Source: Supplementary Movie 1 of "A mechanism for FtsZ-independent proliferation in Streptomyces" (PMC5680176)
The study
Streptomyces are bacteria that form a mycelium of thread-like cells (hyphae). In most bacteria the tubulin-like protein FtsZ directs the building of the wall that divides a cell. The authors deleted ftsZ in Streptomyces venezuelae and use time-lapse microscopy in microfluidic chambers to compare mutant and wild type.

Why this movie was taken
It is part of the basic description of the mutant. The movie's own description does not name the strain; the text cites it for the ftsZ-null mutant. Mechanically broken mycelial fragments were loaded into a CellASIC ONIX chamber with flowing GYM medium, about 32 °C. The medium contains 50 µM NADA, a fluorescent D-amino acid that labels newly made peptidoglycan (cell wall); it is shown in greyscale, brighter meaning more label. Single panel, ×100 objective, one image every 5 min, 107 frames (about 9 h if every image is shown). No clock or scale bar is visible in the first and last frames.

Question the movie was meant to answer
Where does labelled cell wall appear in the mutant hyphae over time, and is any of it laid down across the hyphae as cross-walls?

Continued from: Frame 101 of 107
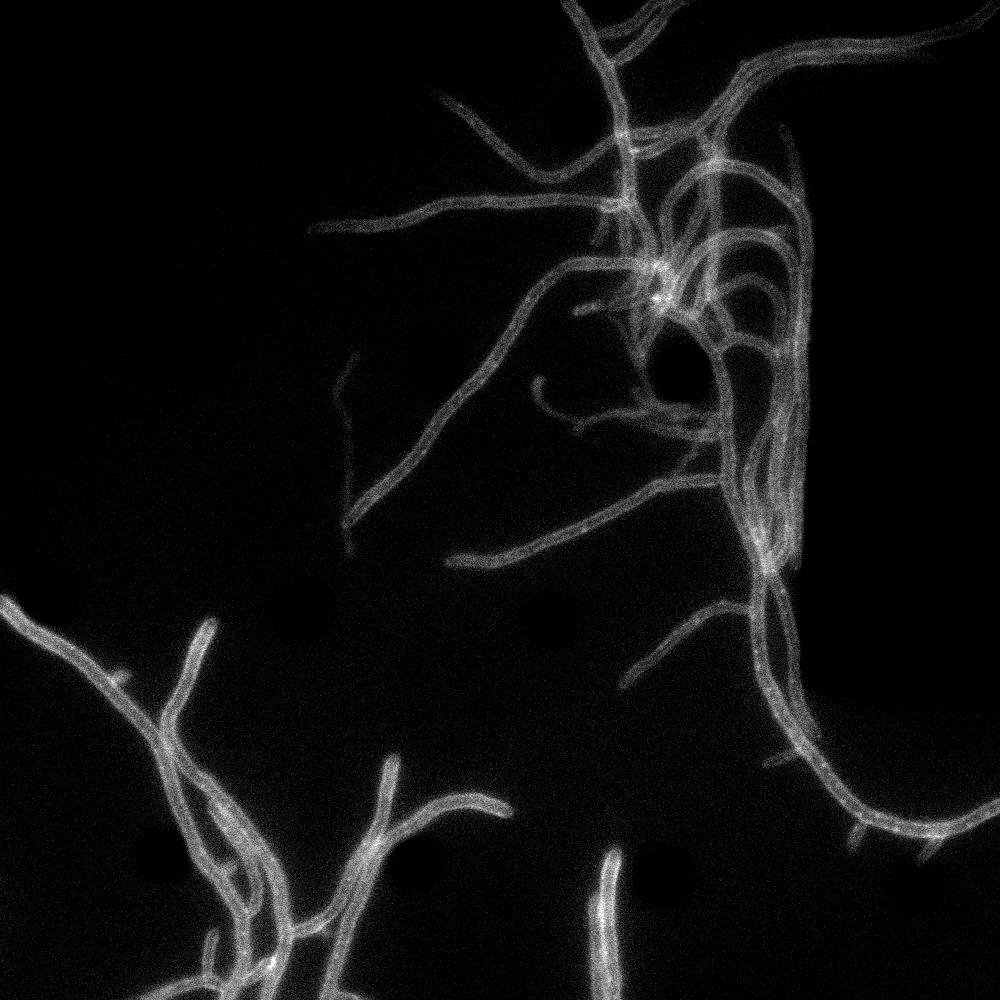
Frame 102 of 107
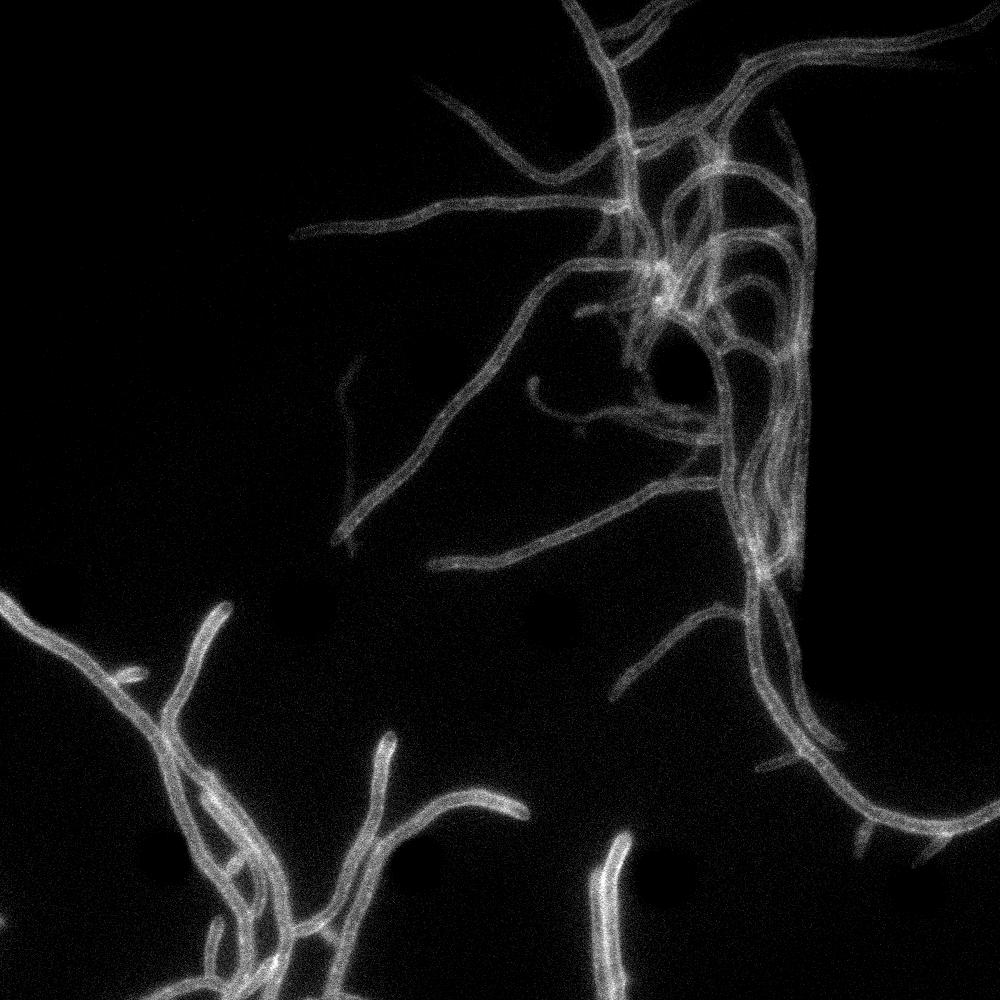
Young lateral branches in the second mycelium have become polar tips. The spur behind its leading hypha roughly doubles within five minutes, its side walls already outlined by NADA, and the bulge on the neighbouring hypha now reaches across most of the gap beside it. The small bump on the inner flank of the pair near the pillar likewise grows to reach, or nearly reach, its neighbour. Established free tips still gain about one to two hyphal widths, with label strongest just behind a dimmer apex, probably because the newest wall has had the least exposure.

The first mycelium's side branch has crossed the isolated fragment, and its tip now emerges on the far side. The inert wall therefore only briefly deflected it, and part of the fragment shifts slightly.

Where two hyphae of the second mycelium lay together near the pillar, they are peeling apart: a dark gap separates them lower down and the bright patch at their overlap is gone, but they still touch near the top. This again argues against fusion or a cross-wall there. No labelled band spans a hypha.

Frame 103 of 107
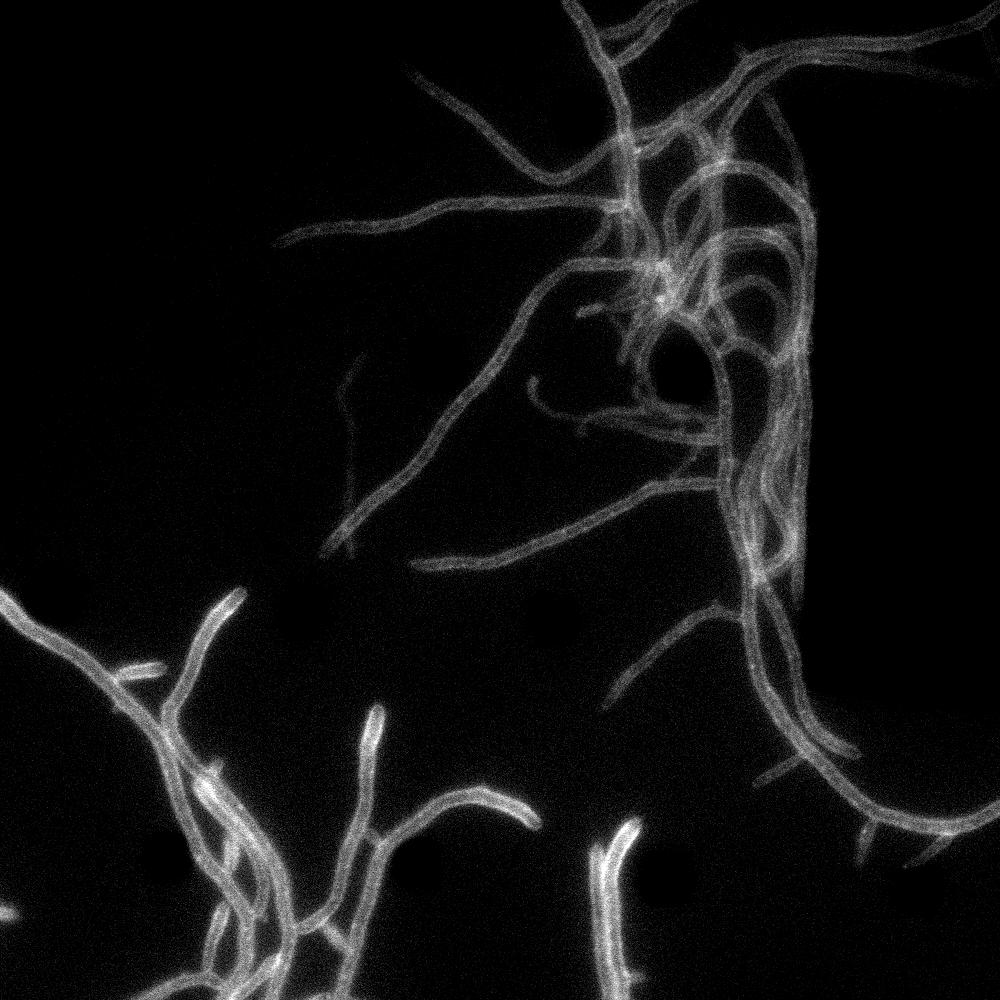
The second mycelium is turning concealed or barely visible branch sites into outgrowths. The spur behind its leading hypha keeps extending, and the lower outgrowth in the gap between the two hyphae near the pillar now clearly bridges to the neighbouring hypha. A short labelled link also appears higher up between this pair, exactly where they were still touching five minutes earlier, as they finally part. It is probably a young branch pushing them apart, though adhesion or a connection cannot be excluded.

Further small bumps have grown on older side wall, including one on the paired hyphae nearest the second pillar, suggesting that DivIVA is still founding sites well behind the tips.

Free tips in both mycelia add roughly one hyphal width or slightly more, with NADA strongest along the side walls just behind the apex. The link lies between hyphae rather than across one, and no complete cross-wall resolves.

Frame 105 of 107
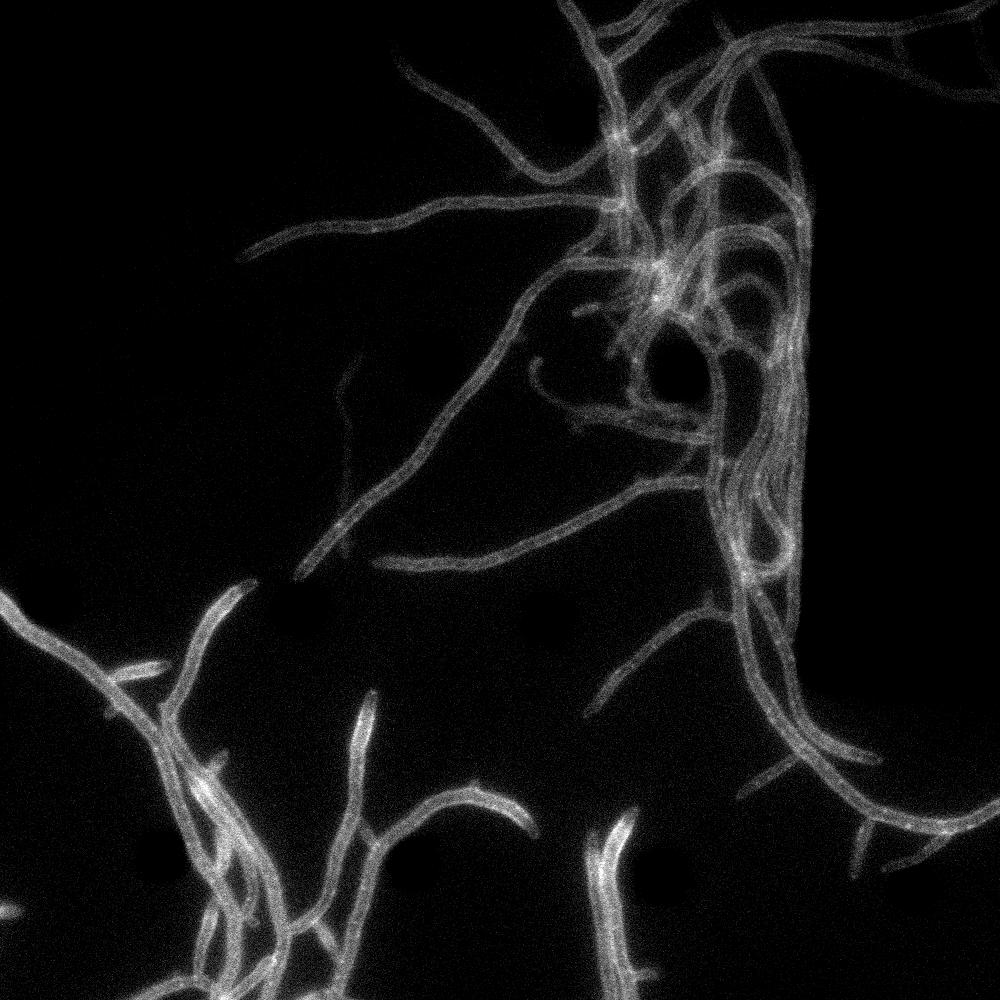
Polar growth continues in the first mycelium, but the second slows abruptly. Over 10 minutes, the first's free side branches each gain about two hyphal widths, while the second's large tips add about one or less. Most of that comes in the first five minutes: they had been adding a width or more every five minutes and now add only about a third of one. As they slow, several change from bright and blunt to dim and tapered beyond a strongly labelled zone. The narrow new apical wall has probably been exposed to NADA only briefly, while their earlier loss of pace may have let label build up just behind it. Why they slow is not shown; local nutrient depletion, a defect at the tip or contact are possible, and defocus at the tip could exaggerate the contrast.

The second mycelium's arched hypha also begins a branch on the outer side of its bend, close behind the tip. A bump absent at first becomes distinct within 10 minutes, probably where DivIVA has gathered at curved wall. Older spurs on both mycelia lengthen.

The first mycelium's main shaft shifts away from the chamber wall, where a confined branch forms a tight loop, consistent with growing hyphae pushing it. Overlap still hides parts of the network, but no complete cross-wall resolves in the exposed hyphae.

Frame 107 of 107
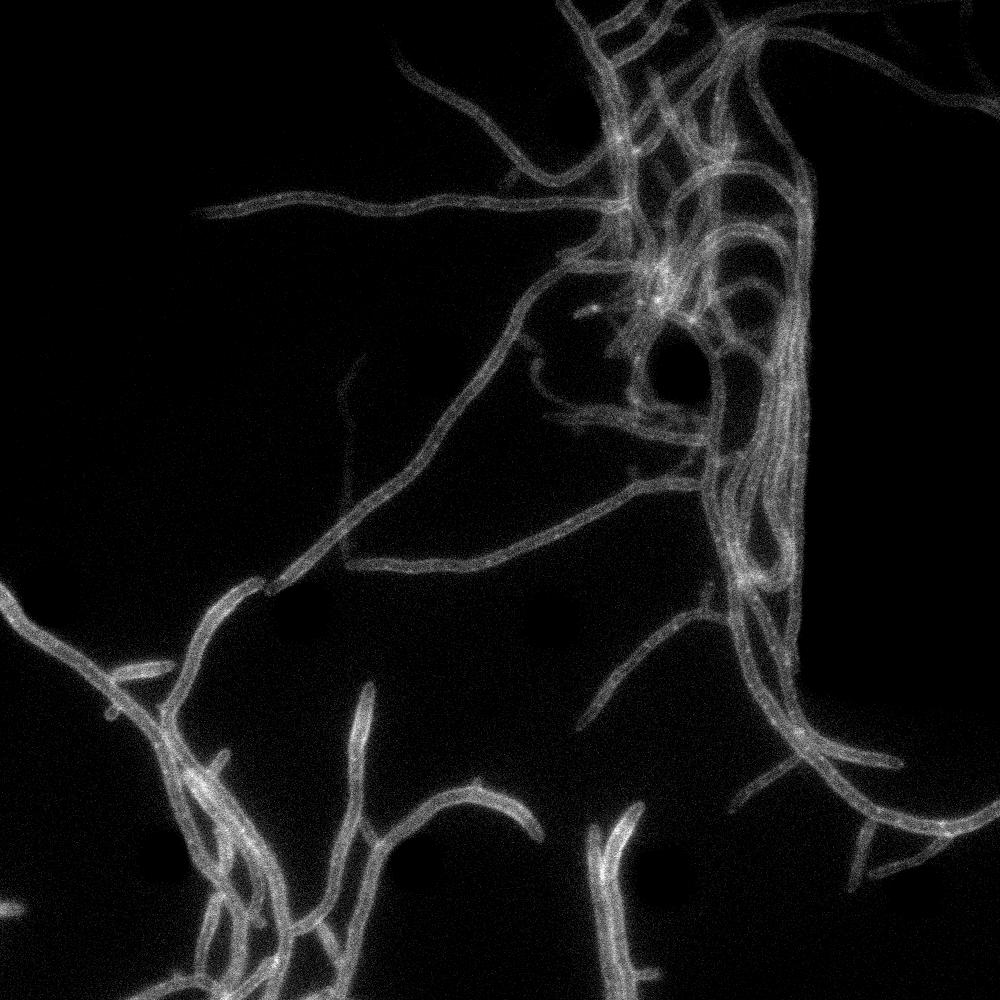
The two mycelia end as separate, still-growing networks. Over 10 minutes the first's free side branches gain about two hyphal widths each, while most large tips of the second gain roughly half to one, so the difference in pace persists. The longest diagonal branch nearly meets a tip of the second mycelium, but a gap remains. A neighbouring branch reaches the end of the inert fragment. The uppermost side branch swings sideways mainly in the first five minutes while still extending, probably through growth-driven bending or flow.

New bumps appear on older side walls and existing spurs lengthen, consistent with continued DivIVA-directed branching. Near the fork, the old stub that filled with dye early on changes again: a focus at its inner end brightens within five minutes and persists, although the stub has not grown for hours. Living hyphae now crowd its base, so this could be wall laid down at or inside the stub's mouth by the neighbouring live compartment, fresh dye binding in a dead pocket, or overlap with a hypha above it.

Labelled lines at some branch bases could be the parent's side wall. Overall, this movie shows wall growth and branching but no clear complete cross-wall; overlap and limited resolution mean rare FtsZ-independent partitions cannot be excluded.

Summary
Streptomyces grows by inserting wall at hyphal tips and founding new tips on older side walls, processes that in other work depend on DivIVA. Here the sheared fragments stayed mostly inert. A stub at a branch point brightened slowly, then filled with NADA within five minutes at about 65 min (frame 14), but never grew; it may have become leaky. A separate focus beside it appeared by about 145 min (frame 30), and this one became the living tip: it was elongating by about 215 min (frame 44) and had forked by about 285 min (frame 58).

Both arms accelerated, then extended steadily by about 355 min, each tip adding roughly a hyphal width every five minutes. The first side branches emerged at about 370–385 min and built a network, while a second living mycelium grew into view at about 420 min. Probably turgor-driven extension buckled hyphae against the chamber wall and pushed inert ones aside, and several apparent junctions later separated as crossings. By about 530 min both mycelia were still extending and branching, the first somewhat more slowly than before and the second much more slowly. If this is the ftsZ-null strain, as the text implies, growth and branching do not require FtsZ.

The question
The movie answers this partly. NADA labels the side walls of growing hyphae as two parallel edges, often strongest just behind a dimmer apex (frames 93, 100, 107). It is also concentrated in the early stub, the restarting focus and the fork (frames 14–58), at some emerging branches, and at some branch bases, where foci can persist.

I saw no clear complete band across an exposed hypha. Several bright patches proved to be overlaps or preceded branches. However, basal foci near the fork (frames 78–107) and a late focus at the inner end of the old stub (frames 106–107) could be partitions. Saturation, overlap and limited resolution leave rare FtsZ-independent cross-walls possible. NADA would also miss partitions made only of membrane: cross-membranes without detectable peptidoglycan are reported in Streptomyces hyphae (PMC4990651, PMC4909990). Without NADA-labelled wild type here, the absence of cross-walls cannot be compared.

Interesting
Growth restarted from a short stretch beside attached hyphae that stayed inert (frames 16–58). A local wall seal or a cross-membrane may have saved one compartment, while the neighbouring stub filled with dye and stayed behind. I am confident of the restart but unsure of the seal, because overlap hides the connection. Laser wounding with a cytoplasmic fluorescent protein and a membrane-integrity dye, followed by electron microscopy, would test it.

NADA foci persist at some branch bases long after emergence (frames 78–107). They could be thickened collars, retained label or FtsZ-independent partitions. Their persistence is fairly secure; their structure is not. Sequential pulses of two differently coloured D-amino acids, membrane staining, electron tomography and photobleaching of cytoplasmic GFP across the base would distinguish these.

Label seems to pile up where extension is slow. The restarting focus was brightest before it advanced, and the second mycelium's large tips became bright and blunt as they lost pace, then slowed abruptly to about a third of a hyphal width per five minutes (frames 101–107). In the paper's NADA movie in nutrient broth, a compact, slowly spreading clump is likewise several times brighter than a fast-growing mycelium beside it. The pace difference is fairly sure, its cause speculative. Measuring many tips with short pulses and DivIVA–fluorescent protein, in mutant and wild type, would test it.

